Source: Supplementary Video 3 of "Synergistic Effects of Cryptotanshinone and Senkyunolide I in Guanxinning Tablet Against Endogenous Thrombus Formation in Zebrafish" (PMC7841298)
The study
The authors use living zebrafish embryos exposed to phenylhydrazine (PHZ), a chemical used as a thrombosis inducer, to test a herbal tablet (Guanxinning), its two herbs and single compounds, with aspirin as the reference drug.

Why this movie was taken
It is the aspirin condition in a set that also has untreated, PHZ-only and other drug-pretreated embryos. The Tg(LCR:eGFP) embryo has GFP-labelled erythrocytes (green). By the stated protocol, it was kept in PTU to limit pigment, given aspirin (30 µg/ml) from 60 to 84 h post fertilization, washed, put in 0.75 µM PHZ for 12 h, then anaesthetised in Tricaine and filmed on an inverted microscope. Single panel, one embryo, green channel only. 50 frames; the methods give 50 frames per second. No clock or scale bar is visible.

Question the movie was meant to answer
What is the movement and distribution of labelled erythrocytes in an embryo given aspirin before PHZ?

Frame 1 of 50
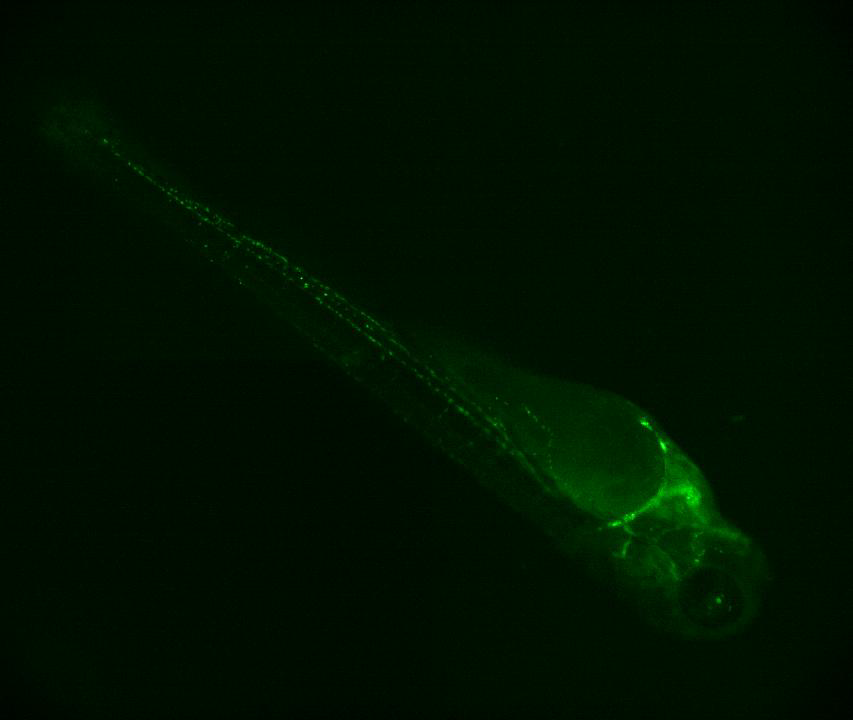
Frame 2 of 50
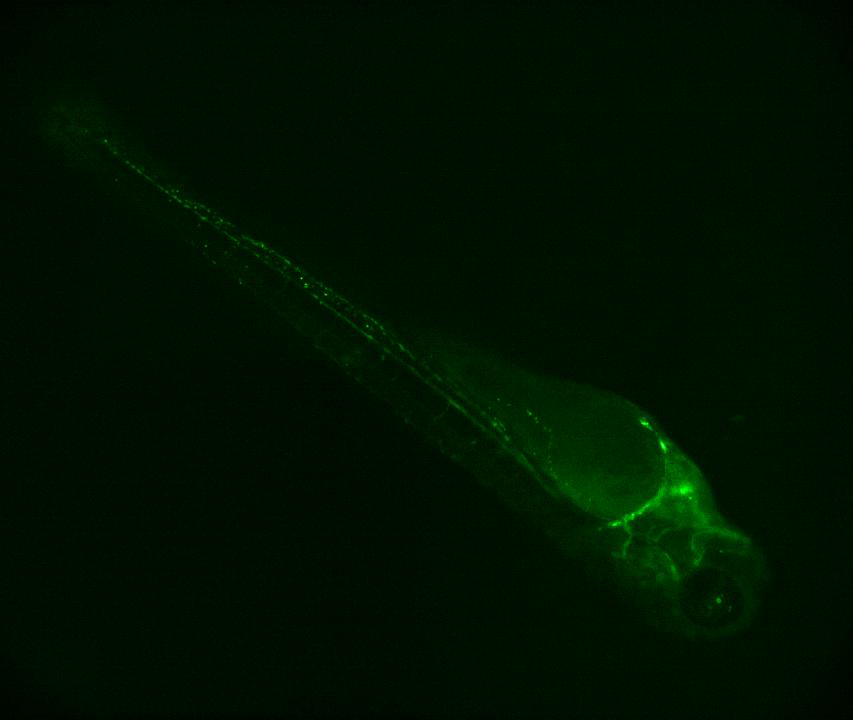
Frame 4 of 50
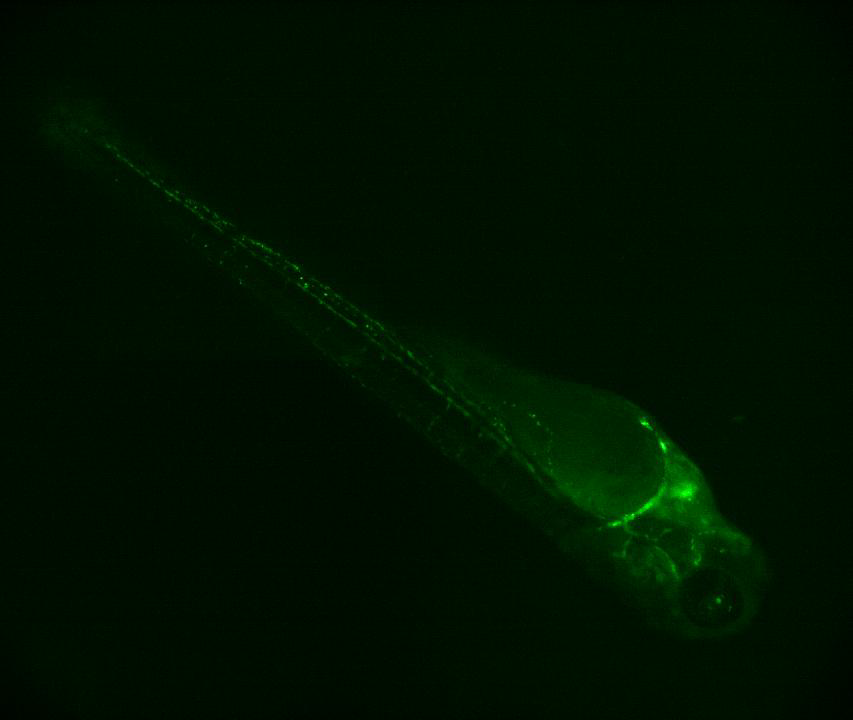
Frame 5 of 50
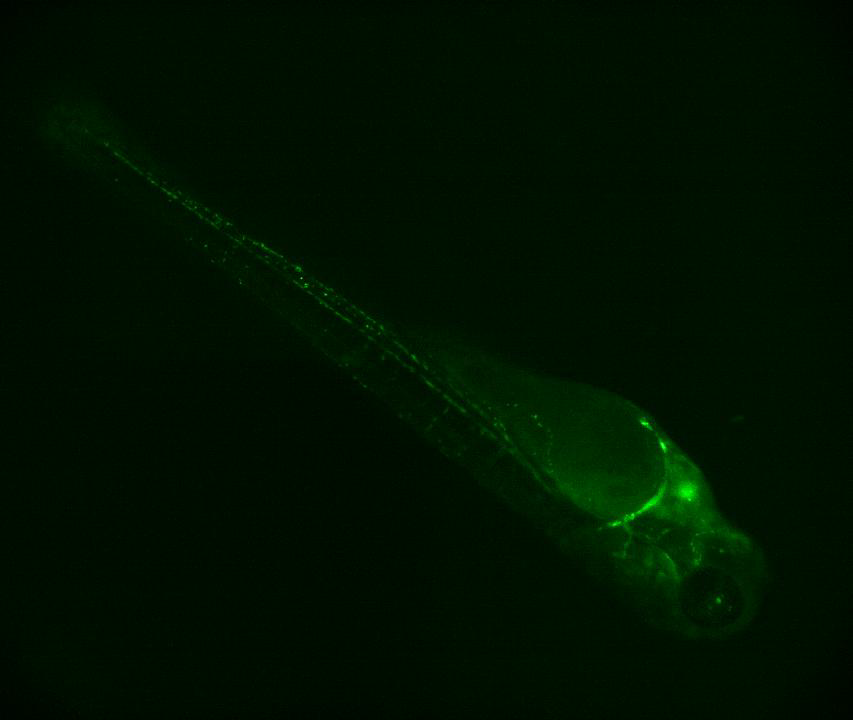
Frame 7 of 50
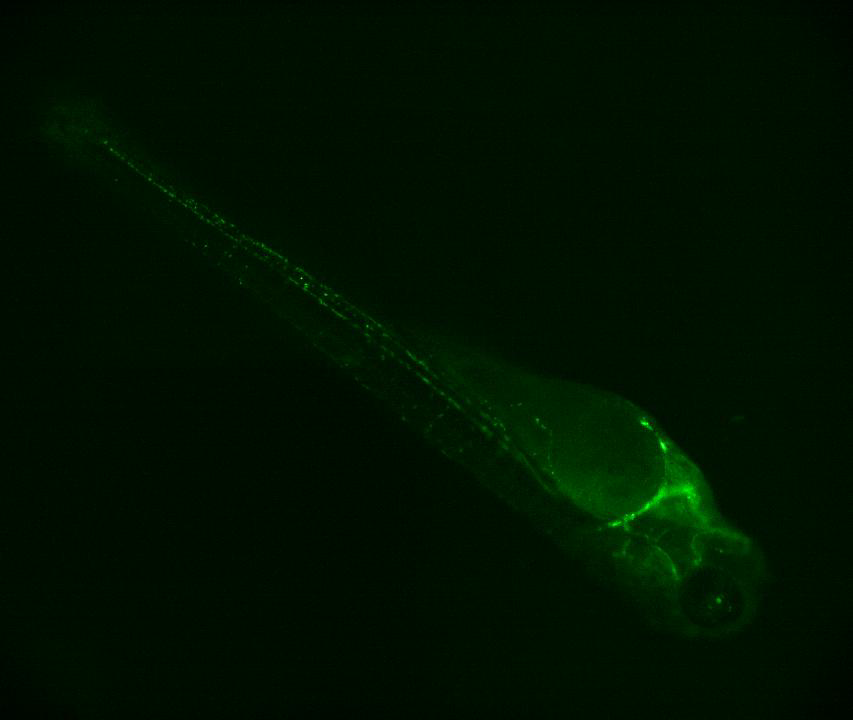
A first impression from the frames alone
Two bright patches and a faint joining line on the ventral yolk rim never move while the adjoining venous stream does. Seen: the two patches keep their place and shape in every frame and cardiac phase. A faint line joins them to the cardiac inflow, continuing the arc of the flowing common cardinal vein. Known: each side of the embryo has a common cardinal vein crossing the yolk, and PHZ makes red cells adhesive. Inference: this could be a stalled opposite-side or ventral inflow channel holding erythrocytes that aspirin did not spare, so local stasis at the heart's door would coexist with open axial flow. A tail-based score would miss it. Iridophores or autofluorescent xanthophores, which PTU does not remove, are a serious alternative.

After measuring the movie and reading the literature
Motionless bright patches on the yolk rim
In one zebrafish embryo given aspirin before a clot-inducing chemical, bright green patches on the edge of the yolk never move while blood streams beside them, but the movie cannot say whether they are stuck red cells or glowing pigment cells.

The test that would identify these patches cannot be run: there is one green channel, no brightfield and no vessel marker. What follows is therefore firm about motion and open about identity.

Two compact bright patches sit on the front-ventral yolk rim in 50 of 50 frames of one embryo. Their brightness varies by under 1% and their position by at most 0.14 pixel, while the nearby vein and heart vary by 5-7%. A kymograph along the rim shows blood streaming through the cardinal vein and stopping at the inflow; beyond it nothing moves. With a proper null, artificial moving spots of 10 grey levels would have been seen in the line, but the bright patches need 20-35, so dim movement inside them is not excluded.

The first description needs trimming. The line reaches only the nearer patch and follows the yolk-pericardium boundary. A third equally still patch lies at the other end of the rim, with a half-static bead beside flowing blood.

Stuck red cells are plausible: the patches are as still as the clots in the PHZ-only fish, and at least as bright, lie on the vein's arc, and have no bright counterpart in the other 4 red-cell movies. But two measurements and one figure speak against leaning on this. Small static rim dots occur in 2 drug-treated siblings, the bright cores are only 26-37 pixels, a size one or two pigment cells could have, and the paper's thrombocyte-reporter fish show spots on the same ventral rim after PHZ, with and without aspirin. Such spots need not be red cells. Wild-type panels show none, but with a different dye and display. I put red cells and pigment cells level, about 40% each. A stalled opposite-side vein has little support.

The paper prints the feature without comment: its Figure 1C aspirin panel appears to be this embryo, patches unmarked. Its score counts cells crossing a chosen point on the vein and would not register them. The nearest opened study, PMC7164150, already reports only partial aspirin protection, with aggregates in the tail vein; only the location could be new.

Cause is untested: there is one aspirin movie, and no before-and-after. Nine heartbeats in 50 frames also do not fit the stated 50 frames per second. Reflected light, a second emission channel, non-transgenic siblings and an endothelial marker would decide. Until then this is a real but ambiguous signal of low interest.

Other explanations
1. Iridophores or autofluorescent xanthophores, which PTU does not remove: about 40%. For: compact, fixed, bright; half-maximum core of only 26-37 px, fitting one or two pigment cells at an assumed 4.2 µm/px (inference); punctate rim spots in the CD41 line; static dots in videos 4 and 5. Against: none in untreated video1, and none seen in enlarged wild-type panels (weak evidence).
2. Stalled opposite-side cardinal vein with a lumen (the first reader's idea): about 8%. For: the line reaches the inflow. Against: boundary-like line, interrupted between the patches; in side view the opposite vein should overlie the near one (anatomical inference).
3. Thrombocytes or other trapped non-erythroid fluorescent material: about 7%. For: CD41 spots on the rim. Against: the LCR line should not label thrombocytes.
4. Codec, debris or optical artefact: about 5%. Against: blocks change every frame and bright injected motion is detectable.

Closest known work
Nearest opened: PMC7164150 (passages read): PHZ larvae with aspirin, red-cell aggregates in the caudal vein and heart staining, aspirin 53.6% inhibition. Same: residual stasis under partial aspirin protection. Differs: scored in fixed stained larvae at tail and heart; no yolk-rim passage found. Left as new, if the patches are red cells: only the site.
- PMC7841298 (source, opened): same patches printed, unmarked.
- PMC8594921 (opened, passages): red-cell clots in caudal vein plexus; cites PHZ caudal thrombosis; no yolk-rim passage found.
- PMC9541210 (opened, passages): PHZ, aspirin 33% effect, caudal vein and heart.
- PMC12298986 (not opened, abstract): PHZ caudal aggregates.
Searches for stasis at this site and for pigment-cell autofluorescence there found no direct match either way.

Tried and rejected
- Hidden flow: excluded only above the limits in a check. The patches are less sensitive than first stated.
- Cardiac jiggle of patches: spectrum near flat, uninformative.
- Drift: excluded (0.2 px).
- Red/blue channels for autofluorescence: unusable (pseudocolour or codec residue, inference).
- Brightness and size as identity: not diagnostic.
- Absence in siblings as an argument against pigment: weakened, since videos 4 and 5 show small static rim dots and CD41 panels show rim spots.
- The first displacement run failed on a library argument, rerun in a check.

